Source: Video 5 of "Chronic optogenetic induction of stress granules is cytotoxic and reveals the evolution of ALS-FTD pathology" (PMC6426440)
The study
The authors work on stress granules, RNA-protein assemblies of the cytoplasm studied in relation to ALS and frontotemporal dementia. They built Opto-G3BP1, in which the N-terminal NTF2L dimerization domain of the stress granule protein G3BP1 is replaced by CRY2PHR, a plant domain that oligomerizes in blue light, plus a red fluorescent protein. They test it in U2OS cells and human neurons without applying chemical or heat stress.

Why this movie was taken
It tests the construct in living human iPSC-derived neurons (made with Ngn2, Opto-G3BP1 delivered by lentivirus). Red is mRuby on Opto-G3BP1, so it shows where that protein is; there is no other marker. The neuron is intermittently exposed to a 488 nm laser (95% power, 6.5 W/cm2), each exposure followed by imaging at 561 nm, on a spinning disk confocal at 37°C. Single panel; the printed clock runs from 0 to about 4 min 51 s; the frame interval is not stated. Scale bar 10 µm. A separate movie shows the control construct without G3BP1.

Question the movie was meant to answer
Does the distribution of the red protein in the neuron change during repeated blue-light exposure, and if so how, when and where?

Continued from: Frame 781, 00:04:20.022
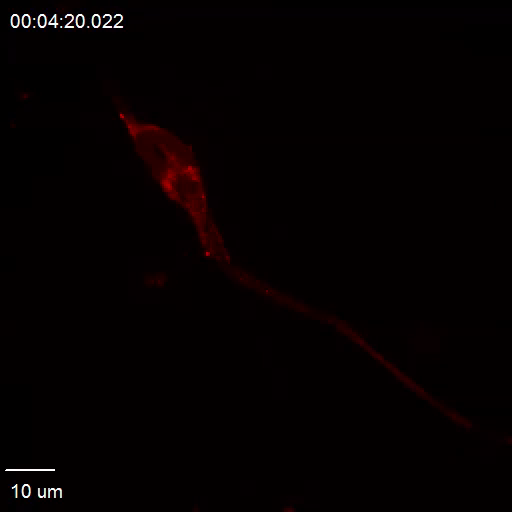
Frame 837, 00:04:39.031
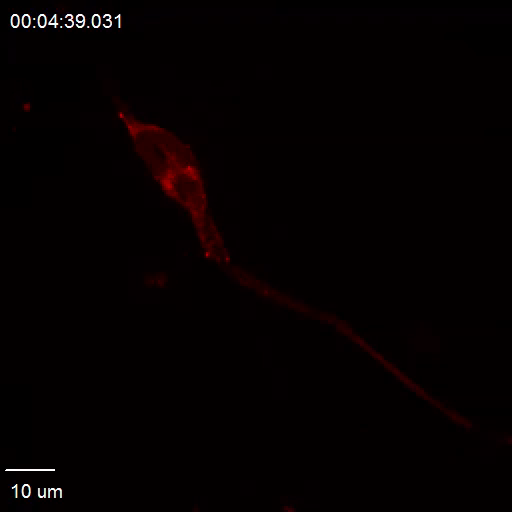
Opto-G3BP1 keeps its established clusters, and the fine ones in the tapering base become distinct again, so their loss at 4:20 was not lasting dissolution. The partner punctum across the neurite junction is recovering by about 4:27 and stays at its old site to 4:39. Small puncta and dim gaps also re-emerge in the base over the same period, gradually and away from a 20-second refresh. Reassembly at the same site is possible, but a cluster that persisted and was briefly blurred is simpler.

The two junction puncta remain separate, but they lie about 4 µm apart, so they may simply not have met. Their persistence shows that neither is draining quickly into the other; it does not show whether the clusters are liquid or gel-like. The punctum at the root of the short process holds too. The neurite punctum dims by 4:39 but is still about twice as bright as its surroundings, and the cell-edge spot beside the nucleus softens; bleaching, focus or exchange could each explain this. The perinuclear patches barely change, and much G3BP1 remains diffuse, so assembly is still partial.

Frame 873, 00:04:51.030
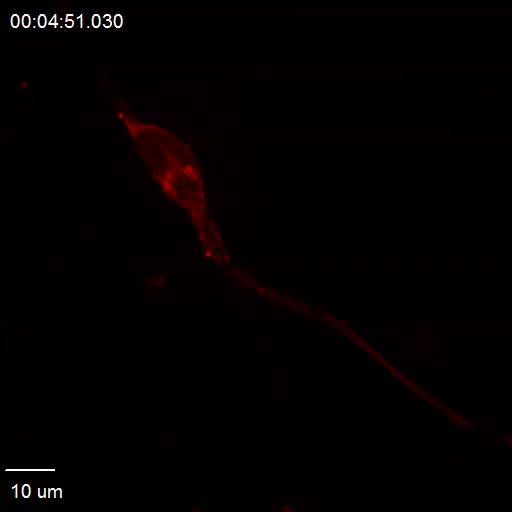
Opto-G3BP1 is still clustered at its established sites at 4:51. The neurite punctum is brighter again by 4:41 and over the next seven seconds or so moves about a micrometre toward the cell body. The junction puncta move less and the neurite outline hardly shifts, so whole-cell drift explains this less well than a local step. A short cytoskeletal step or loosening of a tether is possible. The displacement is small, unlike the long runs of the particle that travelled the neurite earlier.

One junction punctum stays compact and prominent while its partner softens, still separate; the punctum at the root of the short process holds. Fine grain persists in the tapering base, and faint spots return along the edge beside the nucleus.

Over nearly five minutes, repeated blue light thus accompanies partial assembly, strongest in the tapering base and at the root of the short process and sparse in the neurite. A few clusters gain relative to their surroundings, but most stay small, and much protein remains diffuse. Whether G3BP1 is required rests on the control, and whether these are complete stress granules needs RNA or partner markers.

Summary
Opto-G3BP1 links blue light to assembly: activated CRY2PHR should oligomerize and raise G3BP1 valency, while the retained RNA-binding end could add RNA contacts. At 0:00 the protein fills the neuron's cytoplasm almost smoothly and is dimmer in the nucleus. A punctum stands out at the root of the short process by about 2 seconds, others in the tapering base of the long process by 8 to 10 seconds, and one in the proximal neurite from about 10 seconds, which lasts to the end. Clustering in the base strengthens again at 1:09 to 1:20, clearest beside the neurite junction.

Afterwards the clusters mostly persist rather than multiply. The dominant junction punctum stands roughly 40% higher above its surroundings after 3:15 than before 3:00, although the nucleus, which forms no puncta, dims by about a third from its early peak. This suggests that G3BP1 is held there and still recruited. Two puncta on one side of the junction draw together and are one after about 3:20, a possible but unproven fusion. Separately, a small bright particle leaves the far neurite at 0:51 and runs toward the cell body, and a similar one nears the junction at 3:09. Brief fading of spots often falls on a 20-second image refresh and is weak evidence for dissolution. Perinuclear patches probably reflect excluded organelles.

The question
Yes. Opto-G3BP1 changes from nearly smooth to partly punctate during repeated blue-light exposure. The 0:00 and 0:40 frames show the change best; 1:20 to 1:35 shows the clearest field of clusters, and 4:51 shows that sites in the base, short process and proximal neurite still hold puncta. Assembly starts within about ten seconds, in the cytoplasm outside the nucleus, with little in the neurite, and much protein stays diffuse.

The movie answers where and when clearly for the main puncta, but only partly for fine ones. In the separate control movie, one Opto-Control neuron brightens early and then dims in a similar way but forms no puncta in its cell body. That supports a need for G3BP1, and shows that the early rise in signal is not assembly; its neurite is too dim to compare. There is no dark period, so light dependence is not shown here, nor are RNA or stress granule partners.

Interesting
First, a particle travels toward the cell body at about 0.4 µm per second on average, with a pause, covering about 15 µm between 0:52 and 1:30. A similar one passes the fixed neurite punctum at 2:26 to 2:50 and seems to stop near the junction. In other neurons, G3BP1-labelled RNA granules travel with lysosomes (PMC6890474), so this may be a transported granule. Equally, mRuby resists extremes of pH (PMC2633614) and could mark a lysosome-like vesicle. I am confident of the movement, fairly unsure that the two are one particle, and unsure of the cargo. Lysosome and RNA markers, a dark control and nocodazole would tell.

Second, puncta favour the tapering base and the root of the short process over the neurite. Local concentration, RNA supply or organelle crowding could set this, although thin cytoplasm also makes clusters easier to see. The neurite's diffuse signal falls by more than half, further than the nucleus, which could be depletion but also focus or thinning. I am moderately sure of the pattern. Volumetric imaging with a neutral cytoplasmic marker, poly(A) RNA labelling and locally targeted illumination would test it.

Third, the clusters' material state stays open. The two lasting junction puncta are about 4 µm apart, so their separation does not argue for a gel, and the one apparent merger near 3:20 did not conserve signal. FRAP and faster imaging would help. The neurite punctum also ends about 3 µm nearer the cell body than at 0:40; drift of 1 to 1.5 µm explains part, and a step of about 1 µm after 4:41 most of the rest.

